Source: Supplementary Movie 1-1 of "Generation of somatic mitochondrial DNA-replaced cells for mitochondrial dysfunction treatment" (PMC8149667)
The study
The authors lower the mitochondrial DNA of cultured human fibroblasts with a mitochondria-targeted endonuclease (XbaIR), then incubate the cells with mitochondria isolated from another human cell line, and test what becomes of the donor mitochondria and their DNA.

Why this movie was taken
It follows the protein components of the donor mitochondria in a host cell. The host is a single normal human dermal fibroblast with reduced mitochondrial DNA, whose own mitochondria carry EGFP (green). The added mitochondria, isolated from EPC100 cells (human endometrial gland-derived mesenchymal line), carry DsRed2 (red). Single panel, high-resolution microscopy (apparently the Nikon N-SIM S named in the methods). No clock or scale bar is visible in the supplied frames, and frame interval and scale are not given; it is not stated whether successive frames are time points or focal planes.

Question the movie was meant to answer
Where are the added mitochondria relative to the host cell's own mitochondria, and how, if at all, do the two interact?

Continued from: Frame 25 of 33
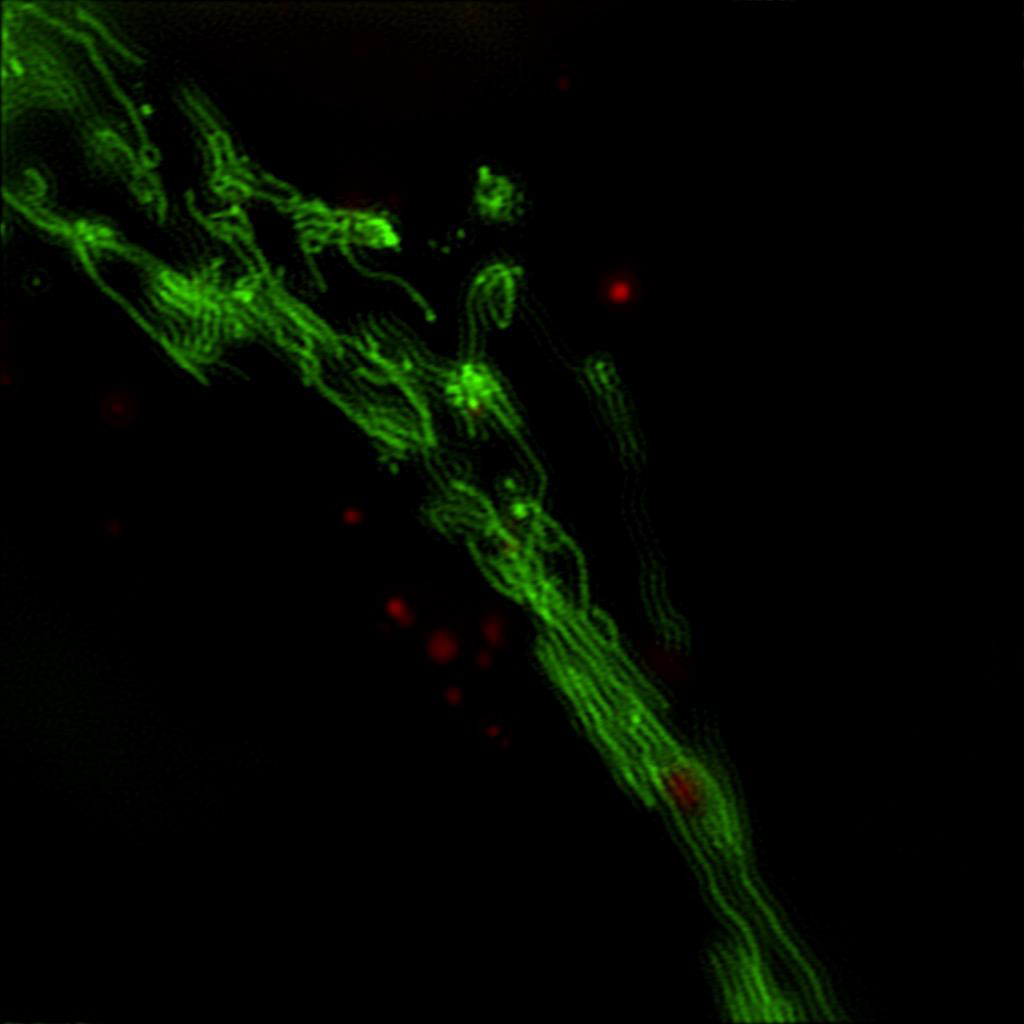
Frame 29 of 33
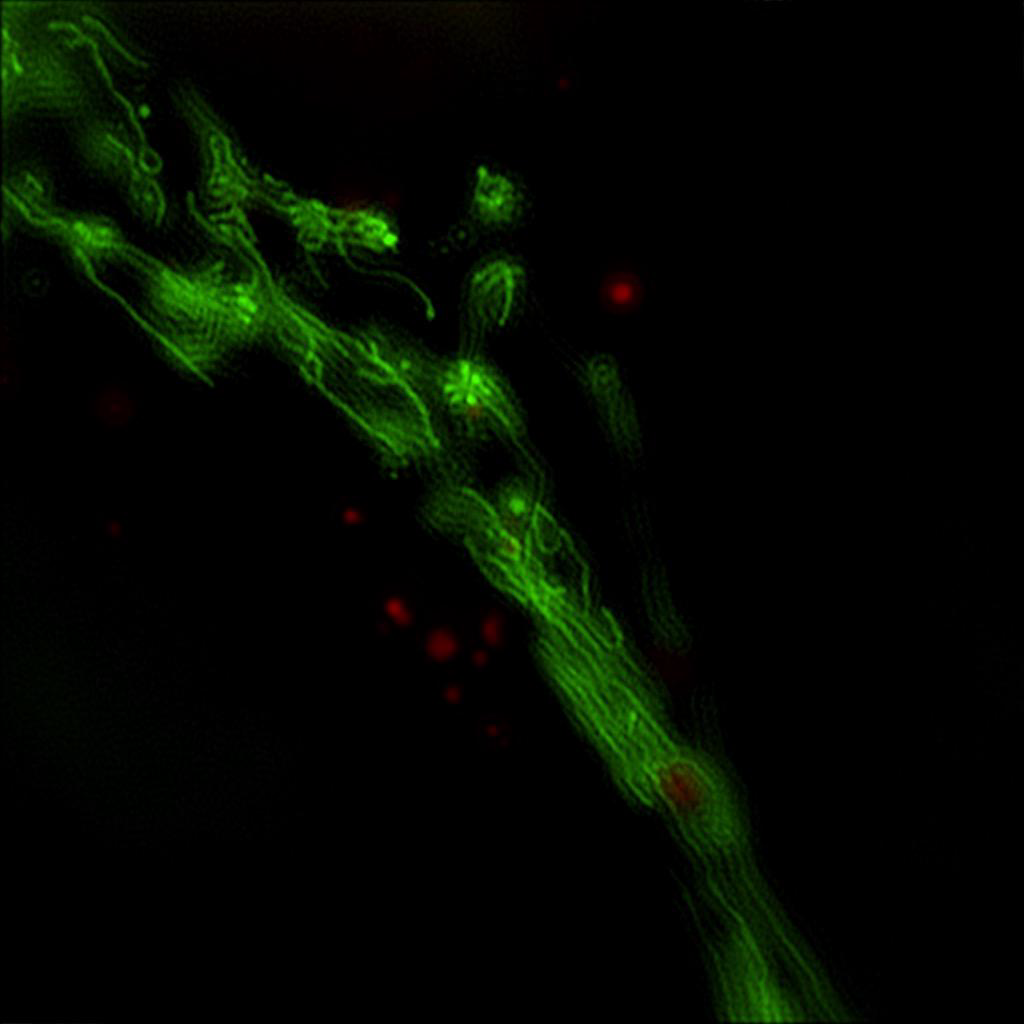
The host's mitochondria mostly hold their layout, with remodelling limited to small bends in individual tubules. The arch along the edge of the bundle loses its smooth curve and becomes narrower and kinked, with a small loop inside its upper part. A slackening tubule, or one pushed by its neighbours, would do this. The contact at its lower end is neither clearly kept nor broken, so fusion there remains unproven. Just below, the hairpin loop comes to look like a hook with a free tip, so if it was closed at all it did not stay so, though one limb may simply have left focus.

The solitary tubule and its thin strand fade together without shortening, which suggests both are leaving the focal plane rather than retracting or breaking. Of the two small EGFP-labelled spheres beside the arch, the upper one dims in place and is lost in haze while the lower keeps its position, so they lie at different depths and there is no sign of merging.

The wedged donor cluster stays put while host outlines bow around it. It may be a compact obstacle, perhaps still enclosed by membrane, though defocus could exaggerate the bulge. A donor body at the lower edge of the granular host clump becomes distinct as the clump's own tubules blur. Outlying donors also hold their positions, and no DsRed2 spreads into the tubules, even those beside the cluster.

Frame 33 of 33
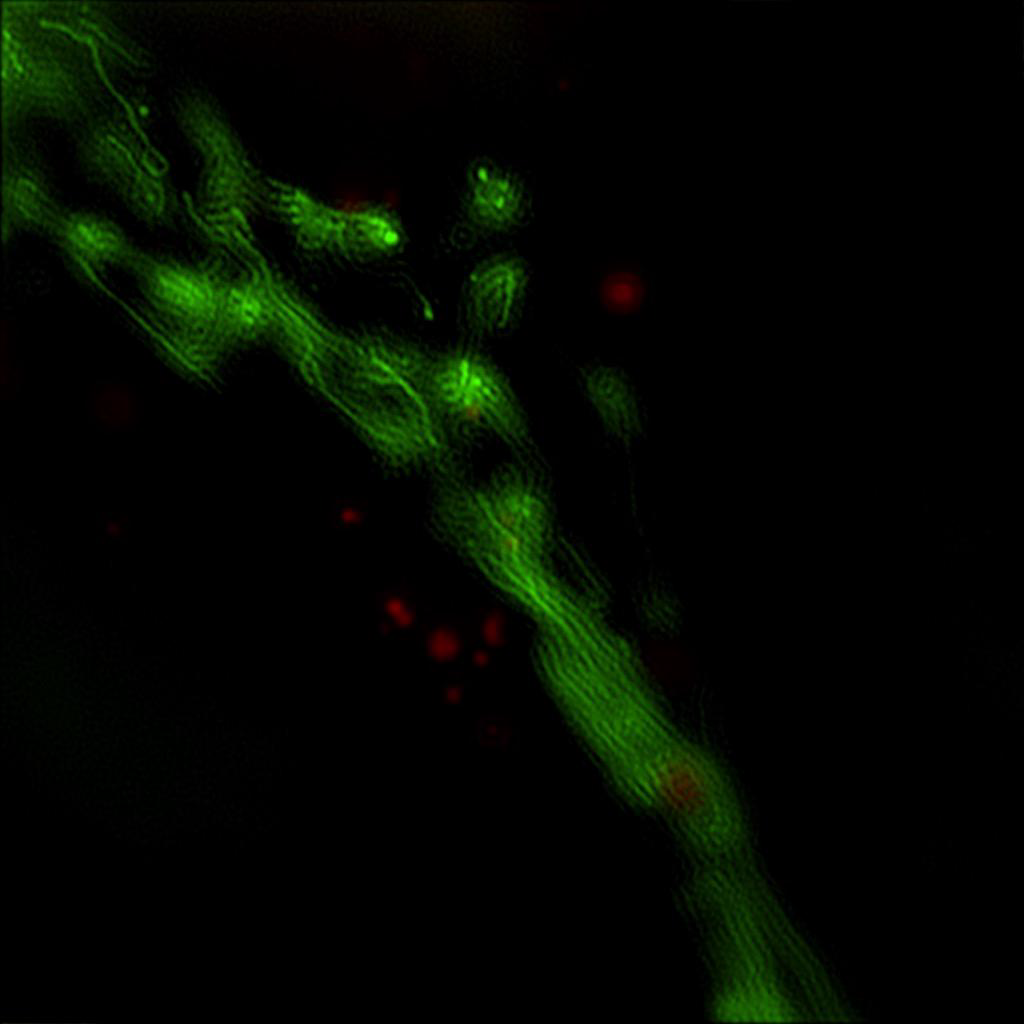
The host's mitochondria keep their layout to the end, and the clearest change is that more donor bodies come into view beside them. A DsRed2 body stands out at the lower edge of one granular clump, two more sharpen along the side of the elongated granular patch, and a small pair lies over the blurred bundle. They hold position while the host tubules around them blur, so focus is probably reaching donors at a different depth rather than donors arriving. The pair overlies EGFP signal, but with the tubules out of focus this shows closeness in the plane, not contact.

The curved tubule with a bright free tip fades from its base while the tip holds position, so it is probably tilted through the focal plane rather than retracting. The solitary tubule likewise becomes two hazy ends joined by a faint line. Stretching could thin its middle, but defocus is simpler. The arch also dissolves into blur, so whether its contact lasted cannot be judged.

The donor cluster remains wedged. Over the whole movie, donor bodies remain discrete while host tubules reach, approach and part. Some lie close enough to suggest uptake, but the movie does not settle whether they are cytosolic, enclosed or outside, and it shows no clear fusion or protein mixing.

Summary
A fibroblast's mitochondria form a motile network that is drawn along microtubules and reshaped by fusion and fission. This host, despite its reduced mtDNA, keeps long EGFP-labelled tubules aligned with its axis, plus some granular clumps and spheres (frame 1). The movie has no clock. Different tubules and donor bodies come into sharpest focus at different frames, while single tubules move sideways. It is therefore probably a living cell stepped through depth, so frames carry both time and depth.

The overall layout persists while single tubules change. The solitary tubule's side arm extends by frame 5, withdraws by frame 8, and curls until its tip nearly meets a second side arm by frame 11; the two part by frame 13. By frame 18 the arm has become a thin strand reaching toward the main network, probably pulled by motors, and from frame 19 it holds its reach. A side branch meets a neighbouring loop by frame 25, while a hairpin loop stands out from the bundle's edge (frames 22–25). An apparent gap in the central bundle (frames 20–21) is probably a change of depth. No fission or fusion is proven. Donor DsRed2 bodies stay compact and nearly stationary, including the cluster between tubules.

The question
The movie answers this partly. Most donor bodies lie apart from the host network, but one cluster sits between tubules throughout (frames 1–33). A faint donor body overlaps the solitary tubule's tip in frames 1–2 and then lies a short distance away. Other DsRed2 bodies lie beside two granular host clumps and over the bundle, clearest in frames 24–33.

The authors describe this set of movies as showing direct contact, and the overlap at the tip and the wedged cluster fit close contact in this plane. Neither shows fusion. Signal in the DsRed2 channel along host tubules remains a constant fraction of the EGFP signal, and is no clearly higher beside the cluster, so protein transfer is not detectable. Fusion that transferred little protein, or happened outside this plane or period, cannot be excluded. Without a plasma-membrane or endosome marker, the movie cannot establish whether nearby donors are cytosolic, enclosed or outside.

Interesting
1. Donor bodies occupy different depths. The wedged cluster blurs with the tubules around it after about frame 20, and two isolated outliers blur too, but most of the outlying group below the bundle is sharpest in frames 24–33, when the network is blurred. The cluster may therefore share the network's depth. Confidence is moderate, because a focal offset between channels could contribute. Z-stacks with a membrane dye and endosome markers would test for uptake.

2. The solitary tubule's thin strand reaches toward the hooked tubule, then persists without a resolved join (frames 18–25). It blurs evenly along its length, so it lies nearly flat and probably did extend. In other cells KIF5B draws such thin tubules from mitochondria, and their fusion helps build the network (PMC7478960). Confidence is moderate for extension and low for exchange. Microtubule imaging, KIF5B knockdown and photoactivation of matrix EGFP in one tubule would test this.

3. Granular EGFP-labelled clumps persist beside intact tubules (frames 1–33), and two have DsRed2 bodies at their edges, clearest late (frames 24–33). They could be damaged mitochondria entering mitophagy, local fragmentation or folded tubules, and the donors beside them could be entering the same pathway. Confidence is low. LC3 and LAMP1 markers, a pH-sensitive mitophagy reporter and comparison with cells of normal mtDNA content would distinguish these.

